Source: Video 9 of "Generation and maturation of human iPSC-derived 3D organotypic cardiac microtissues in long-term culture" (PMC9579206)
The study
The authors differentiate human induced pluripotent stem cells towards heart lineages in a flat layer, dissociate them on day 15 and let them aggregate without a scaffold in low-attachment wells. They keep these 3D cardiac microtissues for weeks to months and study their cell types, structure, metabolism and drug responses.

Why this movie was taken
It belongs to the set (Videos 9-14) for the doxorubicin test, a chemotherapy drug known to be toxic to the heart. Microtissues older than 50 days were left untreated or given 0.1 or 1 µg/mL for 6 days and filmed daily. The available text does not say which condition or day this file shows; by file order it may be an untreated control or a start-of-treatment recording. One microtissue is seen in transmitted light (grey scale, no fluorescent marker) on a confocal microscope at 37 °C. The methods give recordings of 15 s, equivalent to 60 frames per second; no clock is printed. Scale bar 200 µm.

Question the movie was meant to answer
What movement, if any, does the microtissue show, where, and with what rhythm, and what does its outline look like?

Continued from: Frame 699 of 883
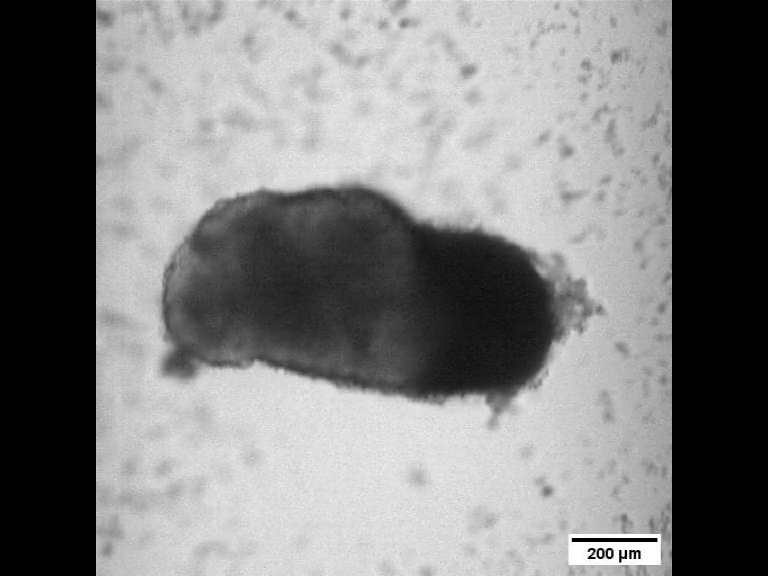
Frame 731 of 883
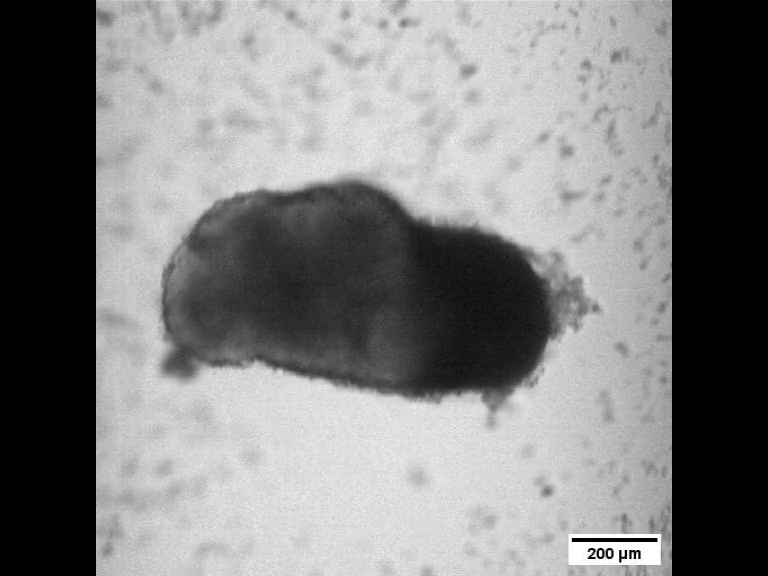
The cardiomyocytes fire the twenty-fourth beat, recover, and start the twenty-fifth. The beat pending at frame 699 has arrived by 704. At 711 the dense end is about three-quarters recovered, but the shoulder still keeps about half its lift; the outline reaches rest at about 723 and is still at 727. By 731 the dense end has again drawn in about 12 µm and the shoulder risen about 10 µm. The rate holds at 120 beats per minute at the stated frame rate.

The domain boundary near the waist and the clump hanging from the dense end shift inward by nearly as much as the dense tip, so that domain moves largely as a unit. Much of the shortening is therefore probably generated in the lighter domain or near the waist, with the dense mass partly carried along, although tilting could contribute and weak contraction there is not excluded. The far lighter border again moves outward by about 1.5 µm at 731, as it did at 671, so a small rocking or bending accompanies each of these beats.

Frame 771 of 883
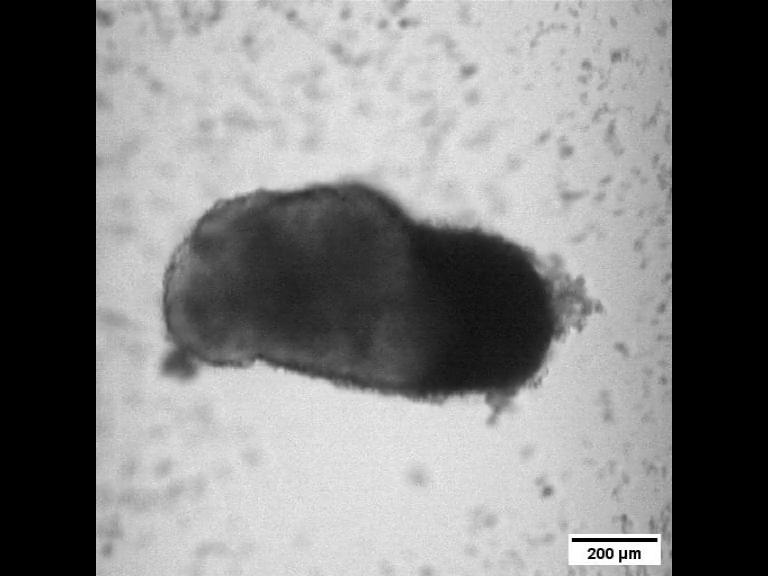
The cardiomyocytes relax from the twenty-fifth beat, rest, and carry the twenty-sixth through its peak. At frame 741 about 3.5 µm remains at the dense end and 6 µm at the shoulder; the outline reaches rest by about 753 and is still to 757. By 760-761 the dense end has drawn in most of its stroke; it peaks near 15 µm at 763, still holds about 8 µm at 767, and at 771 is three-quarters recovered while the shoulder is about half raised. The interval remains 30 frames, or 120 beats per minute at the stated rate.

The shoulder and dense end both reach their peak at about 763, so they are activated together to within a frame or two, as fast gap-junction conduction over this distance would allow. Their mismatch appears only in relaxation. A shoulder merely dragged along by the dense end through a slow matrix should lag on the way up as well, so its own slower cross-bridge or calcium decline remains plausible, although a fast active pull followed by slow elastic recoil would look similar.

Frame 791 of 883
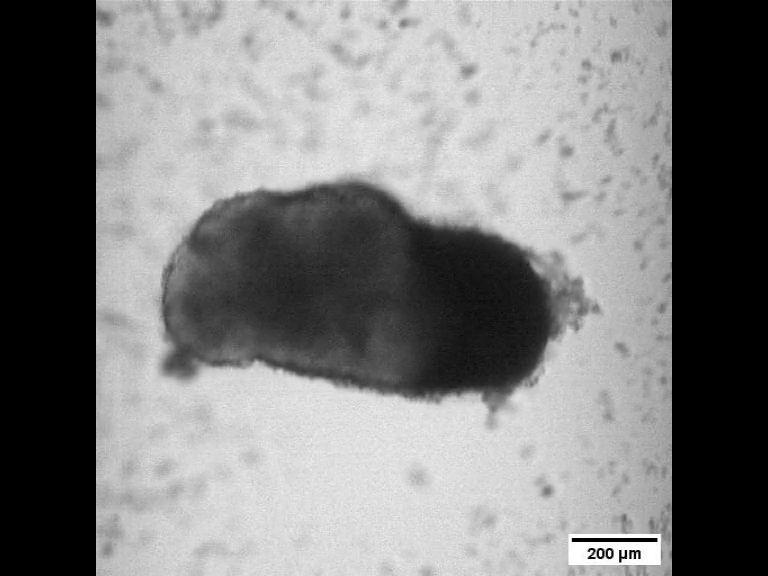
The cardiomyocytes finish the twenty-sixth beat's slow recovery, pass a short diastole, and start the twenty-seventh on time. At frame 775 the shoulder is still about 4 µm up; it sinks to rest by about 784, with no extra contraction through 789. By 791 the dense end has drawn in about 11 µm and the shoulder has risen by roughly 9 µm. The rate is unchanged at 120 beats per minute.

Part of the shortening probably arises within the lighter domain itself. At 791 a small notch in its border opposite the shoulder shifts about 1 µm toward the far end, and the border on the shoulder side dimples more deeply, while the far tip moves little. Inside this domain, tissue near the dense boundary moves about 7 µm, but tissue about 0.2 mm farther from it only about 3 µm. Such local shortening is hard to explain by passive carrying or rocking alone, which supports active cardiomyocytes there.

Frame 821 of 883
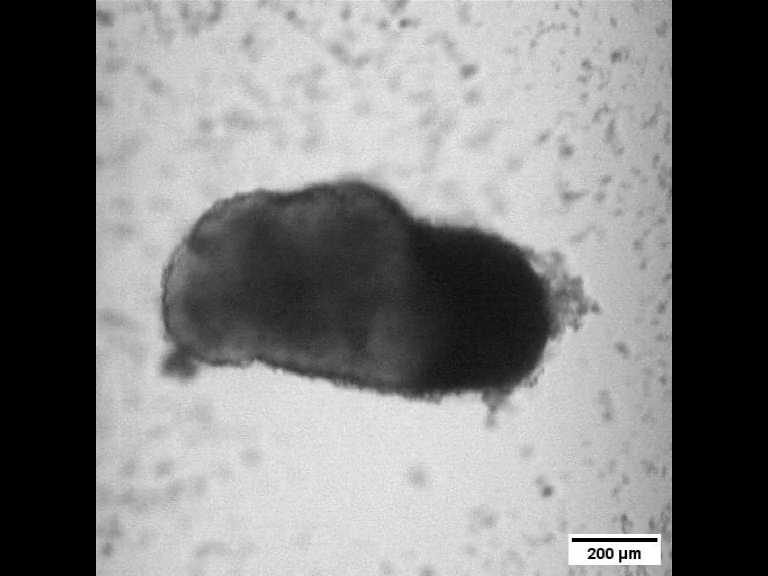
The cardiomyocytes finish the twenty-seventh beat, rest, and begin the twenty-eighth on time. At frame 797 the dense end is still about 9 µm drawn in and the shoulder 10 µm up; by 801 about 3 and 6 µm remain. The shoulder still has nearly 3 µm to fall at 807, and the outline is still only shortly before 817. By 821 the dense end has moved in by about 13 µm and the shoulder has lifted by about 10 µm. The interval remains 30 frames, or 120 beats per minute at the stated rate.

The contracted shapes at 791 and 821 match to within a few micrometres. These neighbouring beats are compared at nearly the same phase, and full strokes across the recording so far alternate by less than 1 µm, which argues strongly against beat-to-beat alternation. Similar shortening on consecutive beats suggests that calcium release and removal are balanced over each cycle, probably keeping sarcoplasmic reticulum load steady, though calcium is not measured. The hanging clump tilts as its base moves, again fitting passive carriage.

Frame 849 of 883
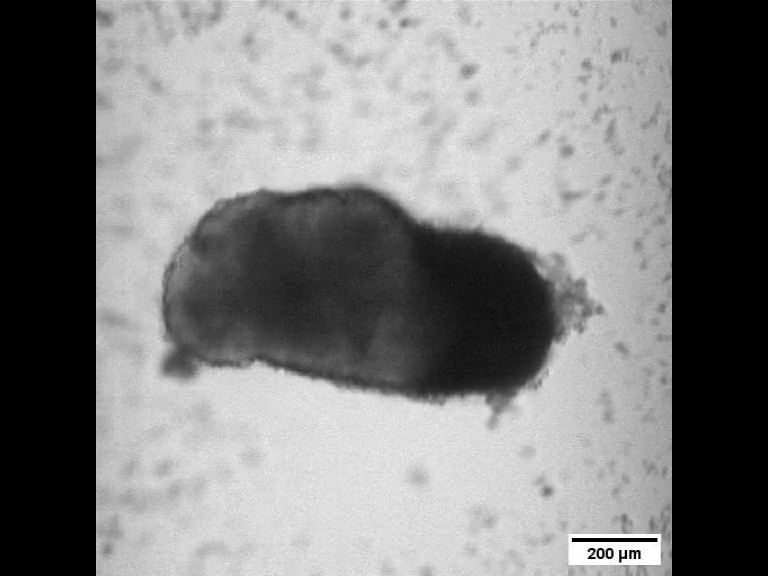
The cardiomyocytes relax from the twenty-eighth beat and settle into diastole. About 100 ms after frame 821, at 827, the dense end has given back part of its stroke, with 8-9 µm left, while the shoulder is still about 10 µm up. The dense end is mostly home by 831-835, the shoulder follows more slowly, with 4 µm left at 835 and about 1 µm at 841, and the outline is still from about 843 to 849. The next beat is not yet visible at 849, which remains compatible with two beats per second.

Comparing 821 with 849, the dense end's border moves outward by about 13 µm and the shoulder sinks by about 10 µm, while the far border moves only 1-2 µm. Part of the dense end's motion is a swing toward the shoulder side, which exaggerates the shift of its oblique border, so shortening along the body stays close to the 1% I gave at 611.

The relaxed shape is unchanged, so working cells apparently have enough ATP for both cross-bridge detachment and calcium pumping. With no blood flow, oxygen must diffuse in. In other thick tissues diffusion becomes limiting beyond about 100-200 µm (PMC7182037), so deep cells could be deprived while outer cardiomyocytes sustain the beat; this view cannot tell.

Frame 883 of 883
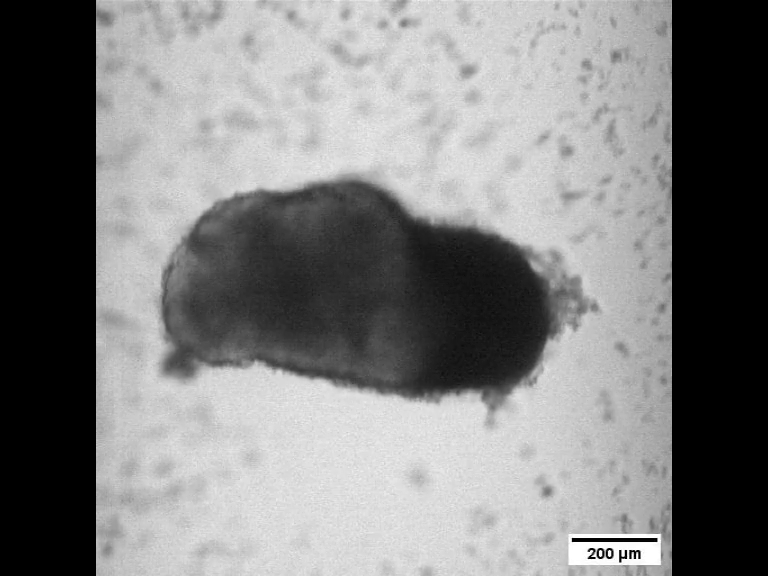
The cardiomyocytes fire the twenty-ninth beat, relax, and reach the peak of the thirtieth as the recording ends. The beat pending at frame 849 shows at 855 as a raised shoulder and a dense end drawn in by about 11 µm. At 861 about 3 µm remains at the dense end and 6 µm at the shoulder; the shoulder still has nearly 3 µm to fall at 867, and the outline is still only from about 873 to 879. At 883 the dense end's border is drawn in about 15 µm and the shoulder raised 12 µm, a full stroke. Thirty onsets average 30.0 frames apart, or 120 beats per minute at the stated rate.

At 883 tissue at the boundary between the domains moves about 9 µm with the dense end, tissue about 0.2 mm farther into the lighter domain only 3-4 µm, and the far border just 1-2 µm outward. That stretch of the lighter domain therefore shortens by about 3%, more than the body as a whole, again suggesting that its cardiomyocytes contribute actively.

Over about 15 seconds the tissue keeps a steady rhythm, equal strokes and the same resting outline. Pacemaking, gap-junction coupling and calcium cycling are therefore probably working together, though none is measured. This would suit an untreated or early-treatment tissue, but cannot rule out doxorubicin exposure.

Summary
In this microtissue, cardiomyocytes contract spontaneously and together. Pacemaker-like cells probably start each beat and gap junctions spread it; calcium release then drives sarcomere shortening, and calcium reuptake and elastic recoil restore length. None of these steps is measured here.

The recording holds 30 contractions, from about 0.2 s (onset near frame 10) to the end at 14.7 s, where the thirtieth is at its peak (frame 883). The mean spacing is 30.0 frames, or 0.5 s at the stated 60 frames per second, with a scatter of about a third of a frame and no pause, extra beat or strong-weak alternation.

In each beat the dense domain's border draws in about 14-15 µm, the shoulder rises about 12 µm, and the far end of the lighter domain moves only 1-2 µm. Both main regions start and peak together, with most shortening done within about 50-70 ms. They relax at different speeds: half recovery takes about 90 ms at the dense end but 155 ms at the shoulder, which settles until only about 0.1 s of true stillness is left before the next beat. Stroke and resting outline do not decline, so energy supply and calcium handling probably keep pace. The drug condition remains unknown.

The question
The movie clearly answers what movement occurs, its rhythm and the outline. The tissue beats regularly at 120 per minute, if 60 frames per second is the true rate. Relaxed frame 579 against contracted frames 431, 731 and 883 shows the movement: largest at the dense domain and shoulder, least at the far lighter end. The whole-movie kymograph shows the rhythm.

The body is about 0.9 mm long and 0.4-0.5 mm wide, cohesive and two-domained, with a shallow waist and loose clumps mainly on the dense end. The outline only partly shows where force arises, because contraction, bending and passive carrying overlap. It does not reveal the condition or any doxorubicin effect. Video 12 of the same set shows what looks like the same tissue with a rougher dense end, still beating at about 110 per minute; this one may be the earlier recording of that pair, but nothing available confirms it. An untreated control in Video 3 beats at only about 27 per minute, so rate alone cannot tell drug from no drug.

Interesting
1. The rhythm is fast and almost clock-like. One dominant pacemaker could entrain all the cardiomyocytes, with immature automaticity keeping the rate high. I am confident of the regularity, but not of its cause. Voltage-dye mapping could locate the origin, and ivabradine could test the role of pacemaker current.

2. Movement is unequal between the domains. The dense mass moves nearly as a unit, while the part of the lighter domain next to it shortens by about 3%, against about 1% for the whole body. The dense mass may therefore be partly carried, with bending adding to the stroke. The inequality is clear; the force source is a moderate-to-weak inference, since the dense part is too opaque to follow inside. Calcium imaging with local strain mapping, cutting at the waist, and later staining for troponin, collagen and cell death would separate muscle, scar-like matrix and a dead core.

3. Recovery is slower than shortening, and slower at the shoulder than at the dense end, although the two contract in step. Slower calcium removal or cross-bridge detachment in shoulder cells, or viscoelastic recoil after a fast pull, could explain this. I am confident of the asymmetry and of the shoulder's lag, not of their cause. Simultaneous calcium and motion recording, with partial SERCA inhibition and blebbistatin, could distinguish them.

